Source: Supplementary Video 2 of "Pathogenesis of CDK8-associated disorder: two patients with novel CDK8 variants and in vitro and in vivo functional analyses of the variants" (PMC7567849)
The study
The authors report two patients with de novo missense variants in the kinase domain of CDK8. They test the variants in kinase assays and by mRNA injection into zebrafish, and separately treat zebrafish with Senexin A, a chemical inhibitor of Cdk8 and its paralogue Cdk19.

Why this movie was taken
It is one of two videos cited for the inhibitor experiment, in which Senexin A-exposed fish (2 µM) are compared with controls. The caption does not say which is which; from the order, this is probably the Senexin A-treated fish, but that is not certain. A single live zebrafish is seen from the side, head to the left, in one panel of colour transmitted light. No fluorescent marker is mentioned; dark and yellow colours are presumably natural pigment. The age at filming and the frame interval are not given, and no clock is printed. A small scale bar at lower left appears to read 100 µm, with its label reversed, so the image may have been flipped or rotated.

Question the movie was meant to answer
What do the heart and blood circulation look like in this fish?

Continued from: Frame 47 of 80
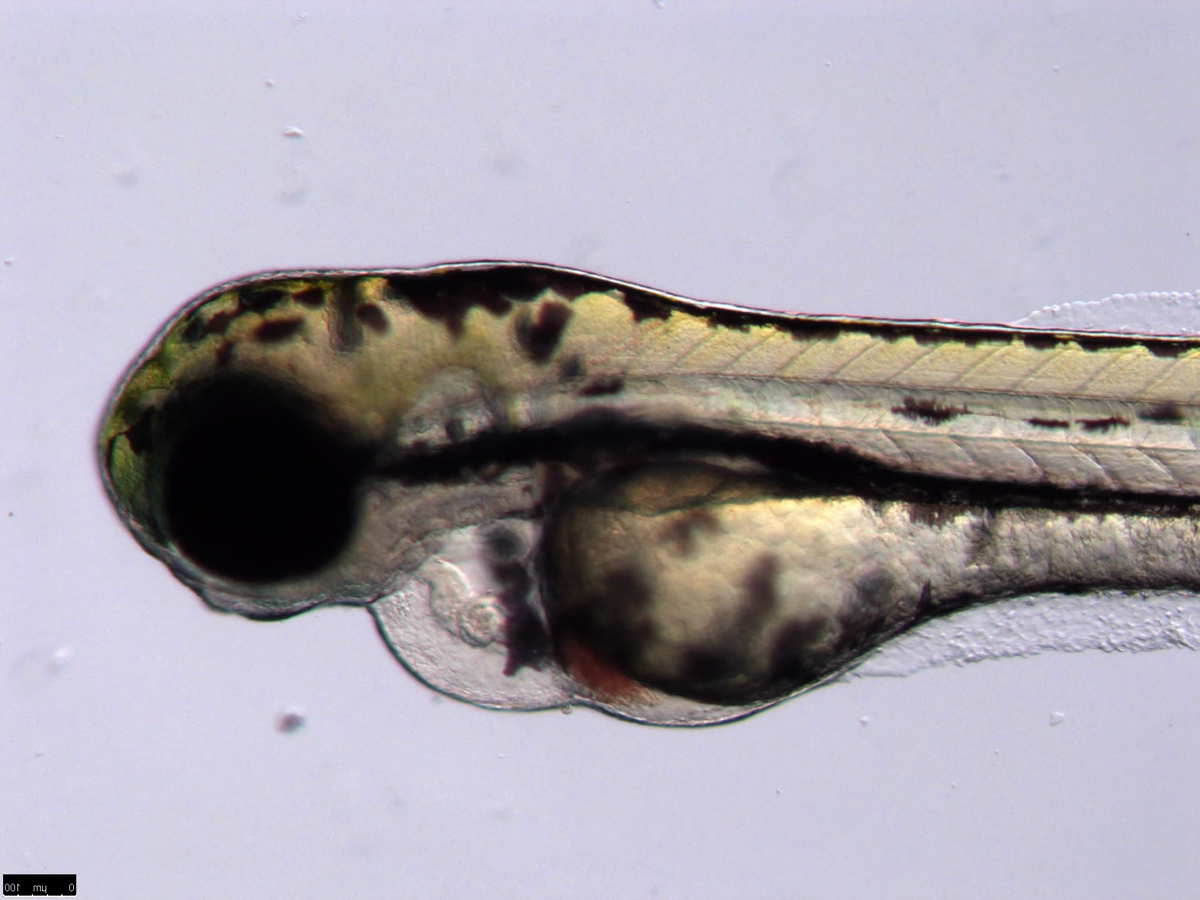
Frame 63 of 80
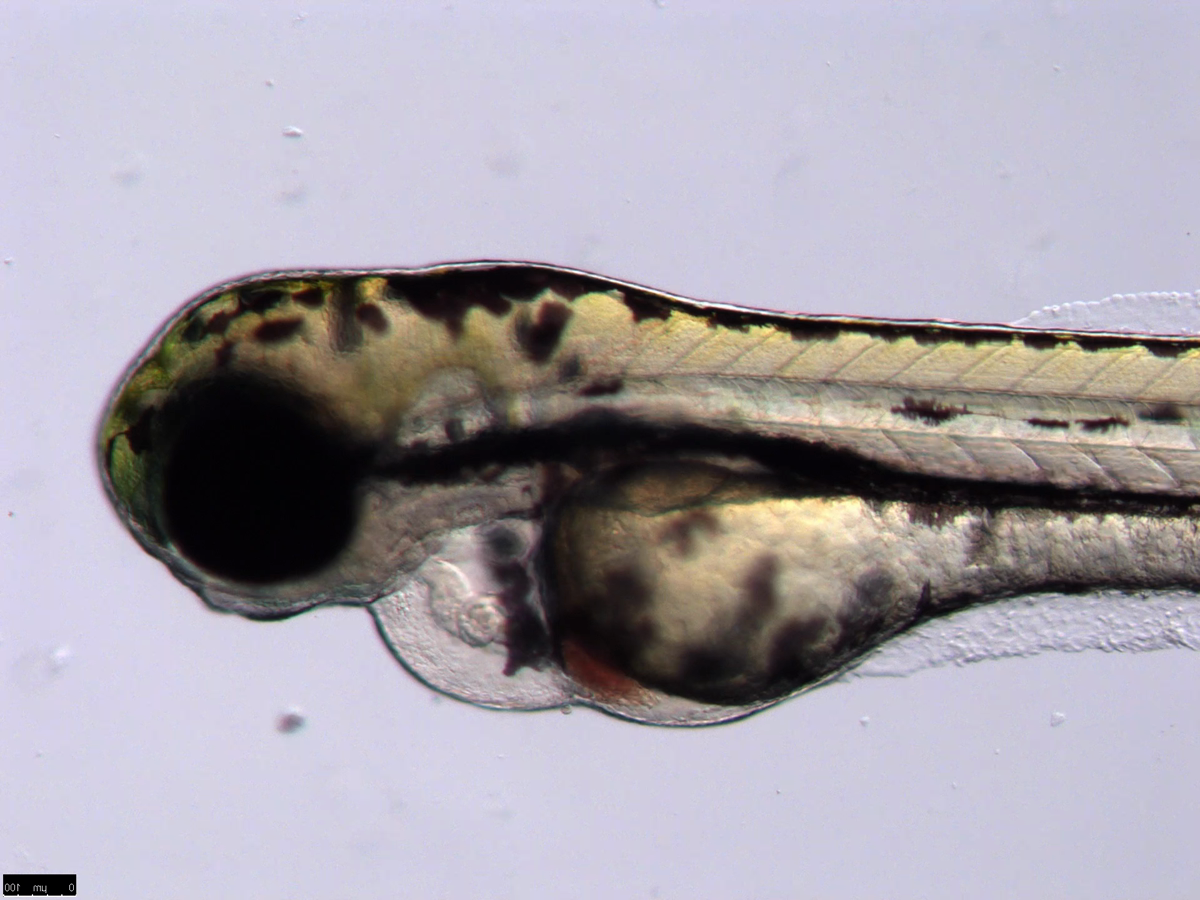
The heart is still beating steadily, and its working range has not visibly changed: the muscle keeps relaxing and shortening between the same broad sac and the same waisted form with a pale ring. In the latest beat, the haemoglobin tint is strong in the rounded end one frame before the upper segment opens and takes it up, and one frame later both are almost pale. What looks like slow filling of the whole heart is therefore two chambers filling in turn, each within about a frame.

The arterial pulse follows the beat. After the upper segment opens and contracts, erythrocytes in the dorsal aorta jump by roughly 80 µm in one frame, against less than 40 µm per frame while the chamber is filling. That delay fits the upper segment being the ventricle and ejecting into the arteries. The cardinal vein shows no such pulse.

The collection on the yolk has neither grown nor shrunk visibly, and its edge still creeps slowly. It is more likely a slow or stagnant pocket than blood replaced as fast as it leaves. The pericardial oedema is unchanged, so a low but forward output remains the likeliest reading.

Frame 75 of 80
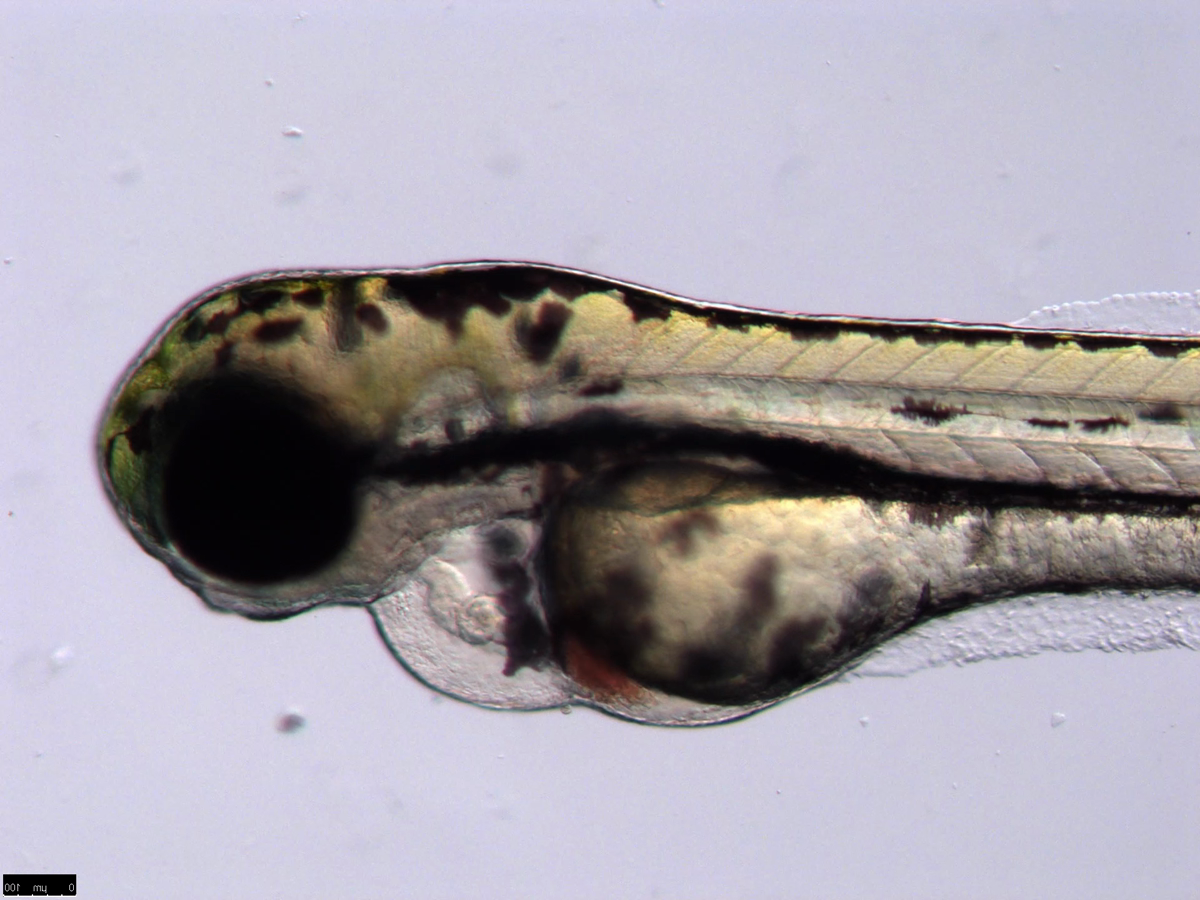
The heart holds the same steady state almost to the end of the movie: the muscle still cycles between a pale, waisted, contracted form and a broad, tinted sac, with no visible loss of excursion. Excitation and shortening therefore remain reproducible.

In the latest beat, both segments are tinted when the sac opens. One frame later the rounded end has paled while the upper segment keeps a trace, and by the current frame the heart is pale and waisted again. This is the order expected when the atrium empties first and the ventricle follows. The two beats before it show the other half of that sequence, with strong tint in the rounded end one frame before the upper segment fills. With only about four frames per beat, exact conduction times and small leaks at the valve cannot be measured.

Erythrocytes still run tailward in the dorsal aorta and headward in the cardinal vein. The collection on the yolk and the pericardial oedema have not visibly changed. Persistent beating with reduced effective output remains the best reading, but whether malformation, poor filling or some regurgitation limits it is unresolved.

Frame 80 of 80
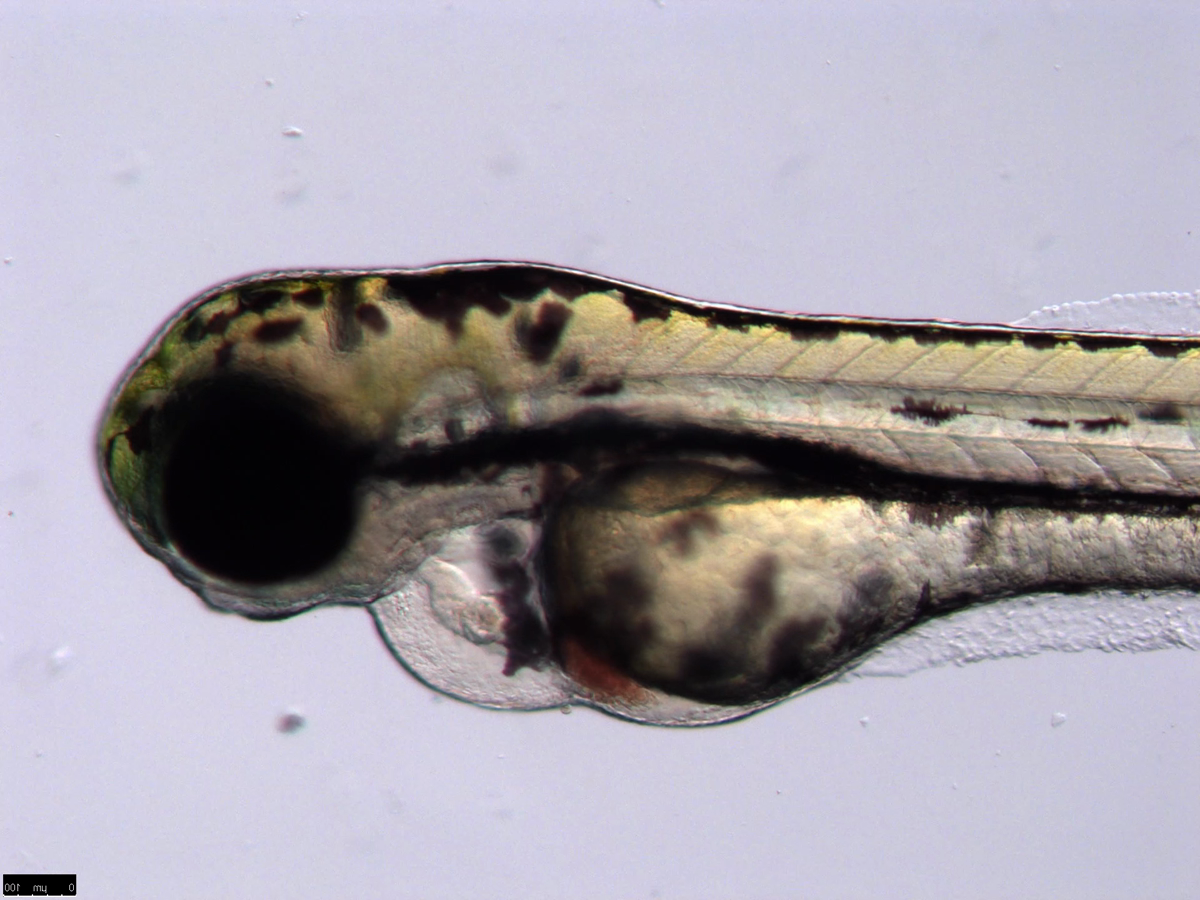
The heart is still beating as the movie ends, and the last frame catches it probably starting to refill. Over this interval it opens once into a broad, haemoglobin-tinted sac, draws back to a slender upper segment with a pale ring, and then begins to relax: the rounded end loses its ring outline and regains a faint tint before the whole heart widens. This again fits an atrium receiving blood first and a ventricle on the outflow side, although no chamber marker confirms the identities.

Tailward flow in the dorsal aorta and headward return in the cardinal vein continue, while the collection on the yolk and the distended pericardial cavity end the movie visibly unchanged. The fish therefore has a rhythmic, contractile heart that drives a real circulation but probably moves few erythrocytes per beat, with slow blood held beside its inflow. If this is the Senexin A-treated fish, inhibiting Cdk8 and Cdk19 may have disturbed the transcription needed for normal heart growth or looping. Oedema stretching the heart, or off-target toxicity, could also contribute; this fish alone cannot separate these causes.

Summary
A larval zebrafish heart draws venous blood from the yolk into an atrium, and a ventricle pumps it to the arteries. In this larva the cardiomyocytes contract rhythmically throughout, and blood circulates, but the heart handles few erythrocytes. It cycles between a pale, waisted form with a thick-walled ring (frames 1, 4 and 20) and a broader sac with a faint haemoglobin tint (first in frame 3). It opens 20 times from frame 3 to frame 77, usually four and twice three frames apart, without loss of excursion. The tint usually appears in the rounded end one frame before the upper segment, which fits atrium then ventricle. By frame 80 the rounded end is refilling.

In the trunk, erythrocytes run tailward in the dorsal aorta, about 40 µm per frame while the ventricle fills and nearly 80 µm per frame after it contracts, and return in the cardinal vein at about 26 µm per frame. A dense collection of erythrocytes stays on the front underside of the yolk from frame 1 to frame 80, its edge creeping by about 1 µm per frame or less, and the pericardial cavity remains distended. Net flow is therefore forward, with a nearly stagnant pocket near the inflow.

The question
The heart is small, narrow and pale, perhaps incompletely looped, in an oedematous pericardial cavity (frame 1). It beats regularly, and a circulation with normal directions persists through the movie. It nevertheless looks reduced. The companion movie, presumably the control, shows no such oedema and no red collection on the yolk; its heart fills with much redder blood, its cardinal vein carries a broader, denser stream, and moving cells are evident in most intersegmental vessels, against only a few here. It beats about every 4.2 frames, similar to this fish if both were filmed at the same frame rate. Depth and focus differ, and this is one fish each. Heart rate per minute is unknown without the frame interval. Treatment is inferred from the video order, so these two fish cannot show that Cdk8/Cdk19 inhibition caused the defect.

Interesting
The rhythm and the atrium-to-ventricle order are kept although the heart moves little blood. Pacemaking and conduction may be spared while growth, filling or valves are impaired. I am confident of the regularity and forward flow at this sampling, but not of the cause. High-speed imaging with calcium and myocardial reporters would separate conduction from contraction, measure backflow and exclude aliasing.

Blood sits almost still on the yolk while the trunk circulation runs. Most venous return probably reaches the heart by another path, leaving a slow pocket. The slow movement is clear; its cause is a guess. Tracking gata1:DsRed erythrocytes there and in the heart, with labelled vessel walls, would show whether they lie in a dilated vein or outside it.

The heart is slender, with a ring-like, thick-walled end when contracted. This could reflect failed looping or expansion, stretching by oedema, or a bend seen end-on. Another compound, berberine, also gave pericardial oedema with looping defects and stretched hearts (PMC7566475), so the form is not specific to Cdk8. A related CDK8/19 inhibitor, Senexin B, did not differ significantly from the negative control in one zebrafish toxicity test at 4 µM, started at 24 hours (PMC6912361), so off-target effects or earlier exposure need testing. Confidence in a malformation is moderate. Confocal imaging of chamber-specific myosins before oedema appears would test it, and cdk8/cdk19 mutants would show whether the defect is specific to kinase loss.

